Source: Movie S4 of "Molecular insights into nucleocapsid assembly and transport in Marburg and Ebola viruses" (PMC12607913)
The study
The authors express Marburg virus (MARV) or Ebola virus proteins from plasmids in cultured human liver-derived Huh-7 cells, without infectious virus in this experiment, and use live-cell imaging to study how nucleocapsid-like structures form and move in the cytoplasm.

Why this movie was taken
It is part of a test of cells given only three MARV proteins (NP, VP35 and VP24), with some of the VP35 fused to GFP, under different cytoskeletal drugs. These cells received 0.3 µM cytochalasin D, which disrupts actin filaments, for 3 h before imaging; other cells received DMSO (control) or nocodazole, which disrupts microtubules. Imaging began about 20 h after transfection. Single panel, greyscale: the signal is VP35-GFP, which can mark nucleocapsid-like structures and also inclusion bodies, usually larger. No nuclear or membrane marker is described. According to the matching figure, images were taken every 3 s for 3 min (60 frames here; no clock is printed). The scale bar is unlabelled, probably 10 µm as in the figure.

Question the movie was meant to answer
How do the VP35-GFP signals behave over time in cells treated with cytochalasin D, and do any travel, how far and how fast?

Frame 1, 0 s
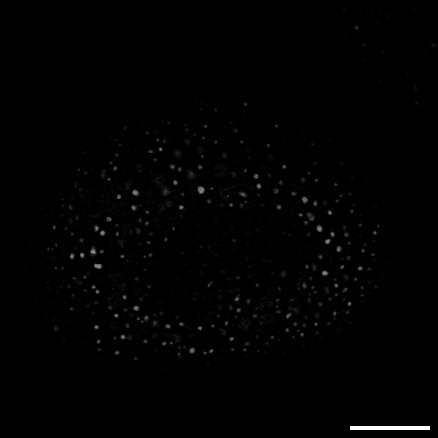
This Huh-7 cell is building part of a Marburg virus nucleocapsid without infection. From other filovirus work, NP polymerises into a helix around RNA, VP35 binds NP, and VP24 helps compact the helix into a rigid rod able to be transported. In infected cells, such rods leave inclusion bodies and travel to the plasma membrane, propelled by Arp2/3-dependent actin polymerisation. Cytochalasin D caps the growing barbed ends of filaments, so if these minimal assemblies use the same motor, long directed runs should disappear, leaving only local jiggling or drift.

After 3 h in the drug, the cell holds a few hundred separate VP35-GFP bodies scattered through its cytoplasm. Most are roundish, and the larger, brighter ones (close to 1 µm if the bar is 10 µm) are probably small inclusion bodies; the fainter dots could be smaller inclusions or nucleocapsid-like structures seen end-on or out of focus. They surround a central region almost free of signal, probably the nucleus, though no marker confirms it. One slender body of about 1 µm near that region's lower edge has the shape expected of a nucleocapsid-like rod, although movement during exposure could also elongate a dot. Assemblies are therefore present despite actin disruption; whether any travel cannot be judged from one frame.

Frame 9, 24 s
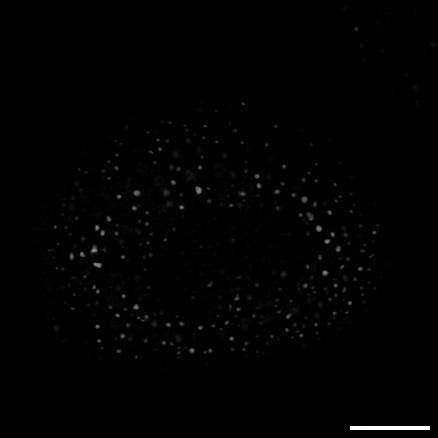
Over these 24 s the assemblies stay essentially in place, with no long directed run that I can follow. The brighter VP35-GFP bodies keep their places relative to their neighbours; half of all bodies shift by 0.1 µm or less, and the brighter ones by no more than about 0.4 µm, if the bar is 10 µm. Neighbours move in different directions, so this is not just drift of the whole cell; it is probably jiggling in crowded cytoplasm, perhaps with slow pulling along remaining microtubules. In infected cells, actin-driven nucleocapsids move at about 100-400 nm/s (PMC6923871) and would cover several micrometres in this time. The stillness fits loss of that motor, but only the DMSO control can show that the drug caused it. Brief runs by the faintest dots could be missed.

The slender body beside the signal-poor centre also stays put, so its elongation is not motion blur. It does not hold one shape, though: within the first 12 s it briefly shows two unequal lobes, and by 24 s it is thicker and slightly bent. Two small assemblies side by side, or one flexible one, fit this as well as a single rigid rod. Closely spaced large bodies, probably inclusions, remain distinct, with no clear fusion.

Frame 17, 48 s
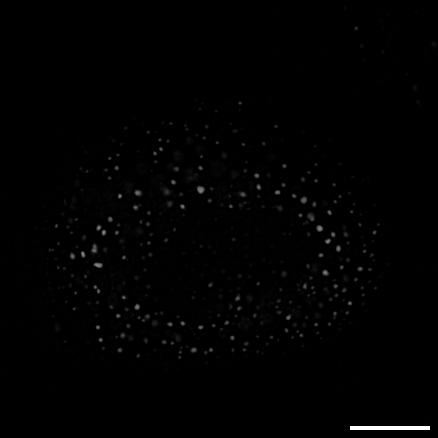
Most assemblies still do not travel: over this interval VP35-GFP bodies shift at most about half a micrometre (if the bar is 10 µm), and I can follow no actin-speed run. Part of the motion is now shared. Most bodies on the left flank creep 0.1–0.2 µm toward the cell centre, while those on the opposite flank and in the neighbouring cell hardly move. Stage drift is therefore unlikely; the local cytoplasm is probably shifting slowly and carrying its contents. At under 10 nm/s, this is far below actin-driven nucleocapsid speeds in infected cells.

One small dot at the upper edge behaves differently. It advances steadily along the edge by about 0.45 µm, continuing a 0.26 µm move in the same direction over the previous 24 s, so this is slow directed movement, near 18 nm/s, rather than jiggling. Slow pulling by a microtubule, a membrane or the cell edge could do this; the movie does not show which. A few other small dots move 0.3–0.5 µm in differing directions.

The slender body stays in place but has shortened to a compact, only slightly elongated spot, so a rigid rod lying in the focal plane is now less likely, although a rod tilting out of that plane could also shorten. One irregular bright body on the left flank changes outline, perhaps two touching inclusions turning or shifting focus; I cannot call it fusion or splitting.

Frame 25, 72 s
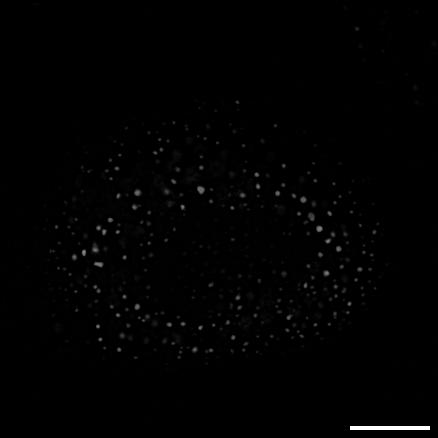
The assemblies remain confined, so over 72 s I have found no VP35-GFP body making a run at actin-driven speed. The one steady mover is still the small dot at the upper edge, which advances another 0.35–0.4 µm in the same direction (if the bar is 10 µm), bringing its total to about 1.1 µm at 15 nm/s. Its neighbours do not share this path, so it is probably being pulled or carried individually, but more than ten times slower than typical actin-driven nucleocapsids. Other shifts are mostly under 0.25 µm.

The slow creep on the left flank now looks more local. Several outer dots move 0.1–0.3 µm inward, while bodies just inside them move less, some of them along the flank, and bodies on the lower flank barely join in. The peripheral cytoplasm is probably deforming slowly, perhaps through residual actomyosin tension or microtubule-linked pulling; the movie cannot separate these.

The once-slender body stays put as a compact spot with a short faint tail, so it can no longer be used to say that a rod is being held still. The irregular left-flank body becomes more triangular without clearly splitting or fusing. The lack of fast transport is consistent with blocked actin propulsion but needs the DMSO comparison.

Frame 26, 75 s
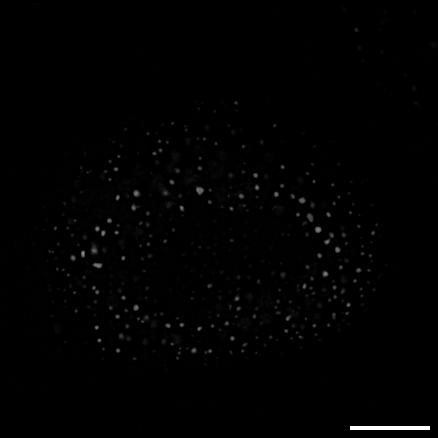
The assemblies do not move relative to one another over these 3 s. Nearly every VP35-GFP body shifts by the same small step, just under 0.2 µm if the bar is 10 µm, and the bodies in the neighbouring cell take the same step. Motion shared by separate cells is most likely a jog of the stage or sample, unlike the local left-flank creep seen earlier.

With that step subtracted, nearly all the bodies I can follow move less than about 0.1 µm. This short gap is a useful test for brief runs: at a few hundred nanometres per second, an actin-driven nucleocapsid would cover roughly 1 µm, and I see no traceable body doing so. Runs by the faintest dots could still escape notice.

The body that began as slender remains compact, and the triangular left-flank body neither splits nor merges. The cytoplasm is probably still holding the assemblies in place, consistent with loss of actin propulsion but not proof of it.

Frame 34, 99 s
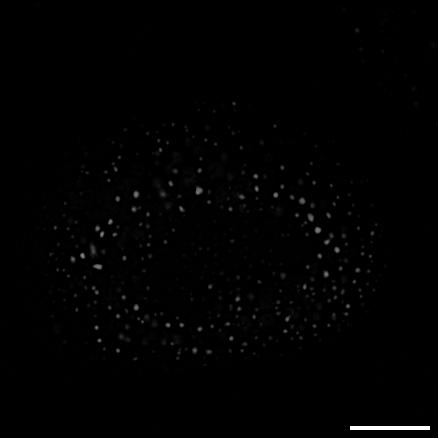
The assemblies are still held in place. Half of the VP35-GFP bodies shift by about 0.1 µm or less and few exceed 0.3–0.4 µm (if the bar is 10 µm), an average of about 15 nm/s at most and far below actin-driven nucleocapsid speeds in infected cells. The small dot at the upper edge keeps its heading and adds about 0.25 µm, so its slow directed movement persists but is no faster.

The inward creep of the left flank nearly pauses. A small step of about 0.06 µm is shared by both flanks and the cell centre, so much of what moves on the left is probably the whole cell or sample shifting. A few large bodies on the middle left flank move slightly farther, 0.1–0.25 µm along the flank, while bodies above them go in mixed directions. This is patchy rearrangement of crowded cytoplasm rather than a stream carrying its contents.

The triangular left-flank body gradually narrows into a tilted streak about 1.5 µm long without travelling. An inclusion could be turning or stretching, or neighbouring assemblies could be shifting in depth; outline alone cannot decide. Above left of the centre, a faint body appears just beyond a compact bright one, probably also by entering the focal plane. The once-slender body remains compact and in place.

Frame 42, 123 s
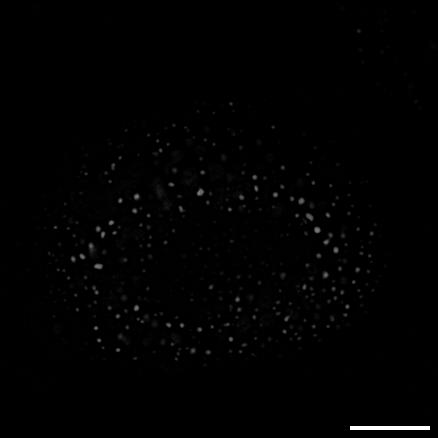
The assemblies still make no actin-speed run. The largest shifts I can follow are about 0.3–0.5 µm (if the bar is 10 µm), averaging about 20 nm/s or less; the upper-edge dot again adds about 0.35 µm in its constant direction, for roughly 1.7 µm in all. VP35-GFP bodies on the upper left, around the signal-poor centre, mostly creep 0.1–0.4 µm inward, while those on the opposite flank edge about 0.1 µm the other way, also toward the centre. Opposed motion rules out simple stage drift and fits slow, slight contraction or deformation of the cytoplasm.

The clearest change is above left of the centre, where a compact body dims to about half its brightness and blends with a fainter neighbour into a streak about 2 µm long; a separate, dimmer body lies just beyond its lower end. The two starting bodies keep their places, so this is more likely two or more assemblies shifting in depth than one very long nucleocapsid (a single Marburg nucleocapsid is about 0.9 µm, PMC6923871). It shows no travel along its axis.

The left-flank streak now has a brighter upper end and a fading tail, consistent with tilting through focus. The once-slender body stays compact and in place.

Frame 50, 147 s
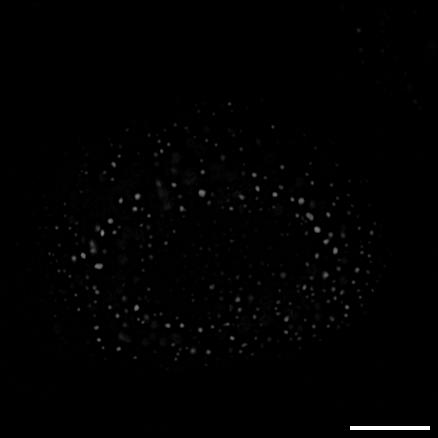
The assemblies remain confined, and I still find no run at actin-driven speed. The largest shifts I can follow, about 0.4 µm if the bar is 10 µm, belong to a few small VP35-GFP bodies on the upper left. These average under 20 nm/s and are no more than jiggling or slow carriage would explain. The upper-edge dot moves on by another 0.2 µm in the same direction. Left-flank bodies creep mostly 0.1–0.25 µm, inward or along the flank, while those on the opposite flank barely move, so the cytoplasm is probably still deforming locally.

The dim streak above left of the centre stays in place, but its make-up changes: at about 135–138 s its upper end brightens into a compact spot, while its lower part stays diffuse and the separate body below remains dim. Because faint signal was already present where the spot appears, an assembly rising into focus is more likely than one travelling there, and the streak looks increasingly like several assemblies in a row. The left-flank streak narrows and brightens along its lower part as a neighbouring body dims, so some assemblies are probably turning or shifting in depth. A large lobed body above the centre becomes rounder; a liquid-like inclusion could relax this way, but rotation or focus would look similar.

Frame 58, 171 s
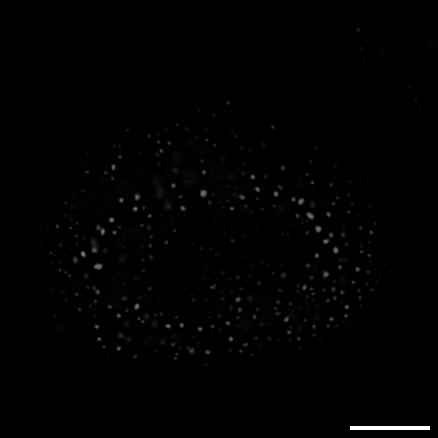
The assemblies stay confined to the end of this interval, so across 171 s I have followed no VP35-GFP body making a run at actin-driven speed. The largest shifts here, about 0.3–0.4 µm if the bar is 10 µm, belong to a few small bodies near the upper and lower edges. Most inclusions move under 0.2 µm, and the left flank still creeps about 0.1 µm inward. The upper-edge dot adds just under 0.2 µm and seems to be slowing, after about 2.1 µm in one direction.

The streak above left of the centre loses the compact spot at its upper end, which fades within about 12–15 s, and the gap above its lowest body becomes clearer, leaving a diffuse elongated part and a rounder lower body. Signal that brightens and fades in fixed places favours separate assemblies in a row passing through focus over one long bundle. Near the lower left edge, another elongated body likewise resolves into two dots.

The body near the centre that first looked slender stays put and is now compact with a small hook, so it is weak evidence for a nucleocapsid-like rod. Shape alone cannot show whether the stationary bodies here include finished nucleocapsid-like structures; the DMSO and nocodazole cells must show whether actin is specifically required for transport.

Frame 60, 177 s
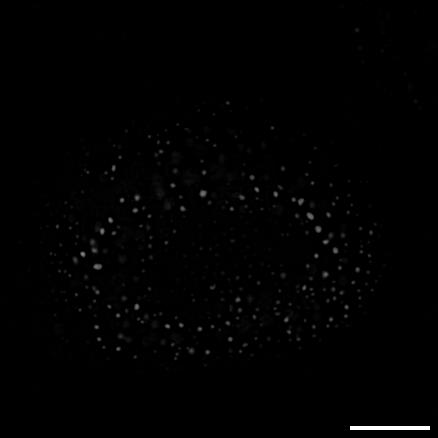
The assemblies end the movie almost as they began it, held in place. Over these 6 s an actin-driven nucleocapsid moving at a few hundred nanometres per second would cover 1-2 µm, but nearly all the VP35-GFP bodies I can follow shift by under about 0.2 µm if the bar is 10 µm. Part of that is a very small step shared across the cell, probably stage movement.

The left-flank streak now resolves into two touching spots without either travelling. This favours two neighbouring assemblies over a single turning rod, although a change in depth could also produce it. The once-slender body stays put with a hooked outline, so two close dots or a bent assembly are as likely as a rigid rod.

Across 177 s, this cell shows jiggling, slow local creep and one small dot carried steadily about 2.1 µm along the upper edge at only 12–13 nm/s. The absence of faster runs is consistent with transport needing intact actin. The DMSO control must show that such runs normally occur, and nocodazole whether microtubules matter.

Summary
This Huh-7 cell makes MARV NP, VP35 and VP24, the proteins that form the core of nucleocapsid-like structures (PMC6923871). VP35-GFP marks about 300 bodies, probably small inclusions mixed with nucleocapsid-like structures, around a signal-poor region that is probably the nucleus. In infected cells, actin polymerisation drives nucleocapsids at about 100–400 nm/s (PMC6923871).

From 0 to 177 s, I could follow no such run. Most bodies kept their neighbours, while outer dots crept slowly inward. Linking the frames changes two early readings. First, small shifts add up: one dot at the upper edge moves about 2.1 µm in one direction (if the bar is 10 µm), at only 12–13 nm/s. Second, the slender body near the centre shows two lobes within 12 s, is compact by about 36–48 s and is hooked at the end, so it is weak evidence for a rigid rod. A streak above left of the centre is probably several assemblies in a row: its parts brighten and fade in fixed places, as expected if they shift in depth.

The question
After cytochalasin D, the bodies jiggle or creep. Once motion shared by the whole field is removed, bodies followed for most of the movie end a median of about 0.3 µm from where they began, and 95% end within about 0.75 µm. Five besides the edge dot reach 1.0–1.25 µm, at roughly 5–8 nm/s. The farthest traveller is the upper-edge dot, about 2.1 µm at 12–13 nm/s. Even between consecutive frames, no body followed for most of the movie exceeds about 0.4 µm in 3 s. A run at 300 nm/s would have been noticed for dots of typical brightness, but could be missed for the faintest.

This fits loss of actin-based propulsion, and it matches an earlier MARV system expressing all the structural proteins, where cytochalasin D stopped long-distance transport while nocodazole did not (about 190 nm/s in DMSO, 220 nm/s in nocodazole; PMC6923871). In the paper's nocodazole movie with the same three proteins, some VP35-GFP bodies do follow long, smooth paths, so this protein set can show directed movement when microtubules are disrupted. It is still not proof here: that movie shows a different cell, with large inclusions, and its scale and timing are not given; nucleocapsid-like structures cannot be told reliably from inclusions; this is one cell; and no DMSO movie was available.

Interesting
1. The cell's outer bodies creep inward from 0 to 177 s, by about 0.45 µm (typically 0.2–0.8 µm) on the left flank and by 0.15–0.3 µm elsewhere, while bodies near the centre change little. Residual actomyosin contraction, dynein-linked pulling or slow cell retraction could do this. I am moderately sure of the movement, unsure of its cause. Test: add blebbistatin or nocodazole and track inert particles alongside.

2. The dot moving about 2.1 µm along the upper edge does so almost in a straight line and at a nearly steady pace, passing neighbours that do not share its path. It may be attached to a membrane, vesicle or microtubule rather than carried by bulk cytoplasm. I am sure of the path, but this is one dot. Test: co-image microtubules and vesicles, with and without nocodazole.

3. Bodies tend to be slightly larger and brighter near the signal-poor centre than at the periphery, yet close neighbours show no clear fusion. Inclusions may grow near the nucleus or coalesce too slowly for 3 min; thin cell edges could also bias size. The trend is weak, with many small dots near the centre too. Test: hours-long three-dimensional imaging and photobleaching recovery.

